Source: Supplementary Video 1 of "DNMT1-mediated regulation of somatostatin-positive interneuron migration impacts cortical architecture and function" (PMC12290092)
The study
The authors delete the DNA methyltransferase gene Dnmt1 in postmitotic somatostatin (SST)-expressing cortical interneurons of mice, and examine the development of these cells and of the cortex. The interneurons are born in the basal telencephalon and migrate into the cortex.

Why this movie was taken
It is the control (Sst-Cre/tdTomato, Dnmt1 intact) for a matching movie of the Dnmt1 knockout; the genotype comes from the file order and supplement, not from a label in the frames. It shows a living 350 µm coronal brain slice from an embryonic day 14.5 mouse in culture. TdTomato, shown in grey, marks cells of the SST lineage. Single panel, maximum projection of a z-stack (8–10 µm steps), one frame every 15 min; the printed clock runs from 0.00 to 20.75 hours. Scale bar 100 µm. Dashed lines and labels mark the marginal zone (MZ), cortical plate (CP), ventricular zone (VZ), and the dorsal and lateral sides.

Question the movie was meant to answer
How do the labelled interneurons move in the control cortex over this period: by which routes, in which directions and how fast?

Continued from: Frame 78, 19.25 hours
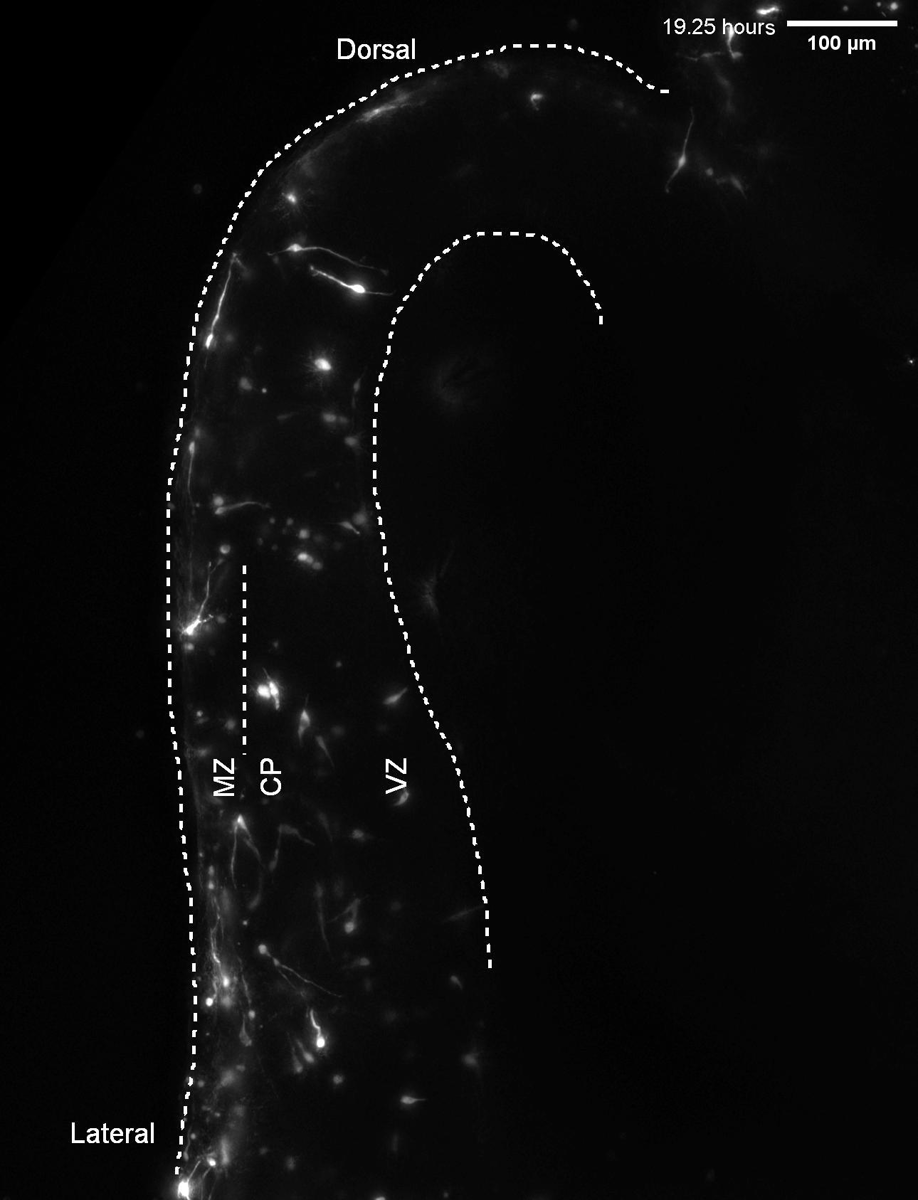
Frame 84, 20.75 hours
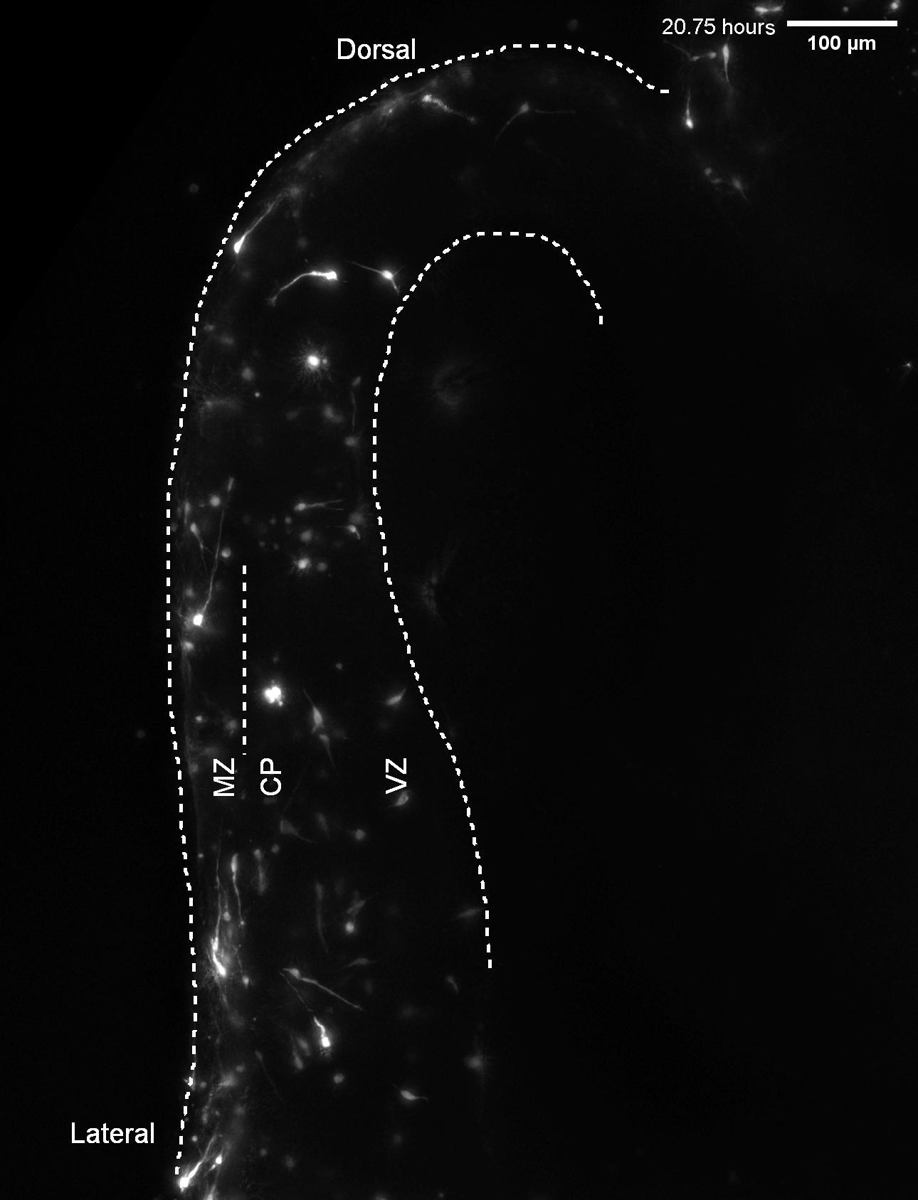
The interneurons at the cortical curve now send traffic both ways through the wall. The more superficial cell draws its soma about 85 µm inward (near 55–60 µm/h), passes its neighbour and ends beside the ventricular border with its leading process shortened. The repolarised deep cell loses its inward process and lengthens the pial one. Its soma then moves about 25 µm pialward, mostly after 20.50 hours. This confirms the suspected turn back and again puts process selection before nuclear movement.

Beneath the pia, one soma climbs dorsally about 85 µm in two runs separated by a near-halt from 19.75 to 20.25 hours, probably two cycles of nuclear pulling. Another appears to slide laterally by about 70 µm. The inward-pointing cell crosses roughly 70 µm to the deep band, though its start overlaps a stationary soma. A lateral cell creeps another 30 µm obliquely deeper, while the file in the plate stays bunched. Over the movie, these control cells therefore alternate tangential and radial travel, with long pauses.

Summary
SST-lineage interneurons migrate by extending and selecting leading processes, then drawing the soma forward, probably by actomyosin- and microtubule-driven nuclear pulling. The movie shows the cell movements but not those motors. At 0.00 hours cells already occupy the marginal zone and a band deep to the cortical plate, with few dorsally, consistent with lateral entry. Superficial cells soon move in both directions, while many deep somata stay parked. From 5.75 to 7.50 hours two cells run dorsomedially in line under the dorsal cortex, the fastest sustained travel seen, then separate in opposite directions beneath the pia. Between 7.25 and 10.25 hours cells leave the marginal zone; one resumes dorsomedial travel and another enters the plate and backs out. By 13.00 hours two lateral cells have followed similar oblique courses into the plate, where they stop beside a resident soma, while a third halts near the border. From 14.75 hours cells at the cortical curve repolarise. By 20.75 hours one has moved inward to the ventricular border, while its neighbour has turned pialward.

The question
The movie answers partly. Routes are clear: cells travel tangentially beneath the pia and obliquely or radially between the marginal zone, plate and ventricular border. Directions are mixed: dorsal, medial and lateral travel occurs beneath the pia (3.00, 7.75, 10.25, 19.25 hours), with inward and pialward travel at the curve (7.75, 20.75 hours), and single cells reverse (9.25 to 10.25 hours). Active cells commonly cover 20–60 µm/h. The two dorsal runners each keep up about 100–115 µm/h for 1.5–1.75 hours, with a half-hour burst near 150 µm/h and single 15-minute steps of 35–40 µm, while pauses last up to hours. Control interneurons in culture average about 55 and peak near 130 µm/h (PMC7642122). The present values are estimates from selected, conspicuous cells. Overlap, projection and sampling prevent a population mean or net directional bias, and this control alone cannot show Dnmt1's effect.

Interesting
1. One deep cell reaches the ventricular border by about 6.75 hours, stays there for some eight hours, then edges 15–20 µm back with a new pialward process by 16.50 hours; another near the curve also turns pialward. In other work interneurons probe the ventricular surface and may turn back (PMC1950908). The surface may reset polarity or supply cues. I am confident of the visits, less so of their function. Slices could be tracked with the border cells photoconverted, or with ventricular progenitors ablated.

2. Two lateral cells entering the plate converge on a soma that was already parked there, and a third stops short of them (compare 4.25, 9.25, 13.00 and 14.75 hours). Contact, a shared substrate or a local stop signal may arrest them. Confidence is moderate, because projection could place separate cells together. Finer z-sampling, with the resident cell ablated, would test this.

3. Some cells in the plate and deep band lose long processes and appear rounded, including the parked plate cell by 9.25 hours and a group dorsal to it, which becomes several small bodies. They may be stopping, or dying in culture. The change is clear but its cause is not. A death dye during imaging and cleaved caspase-3 staining afterwards would separate these.

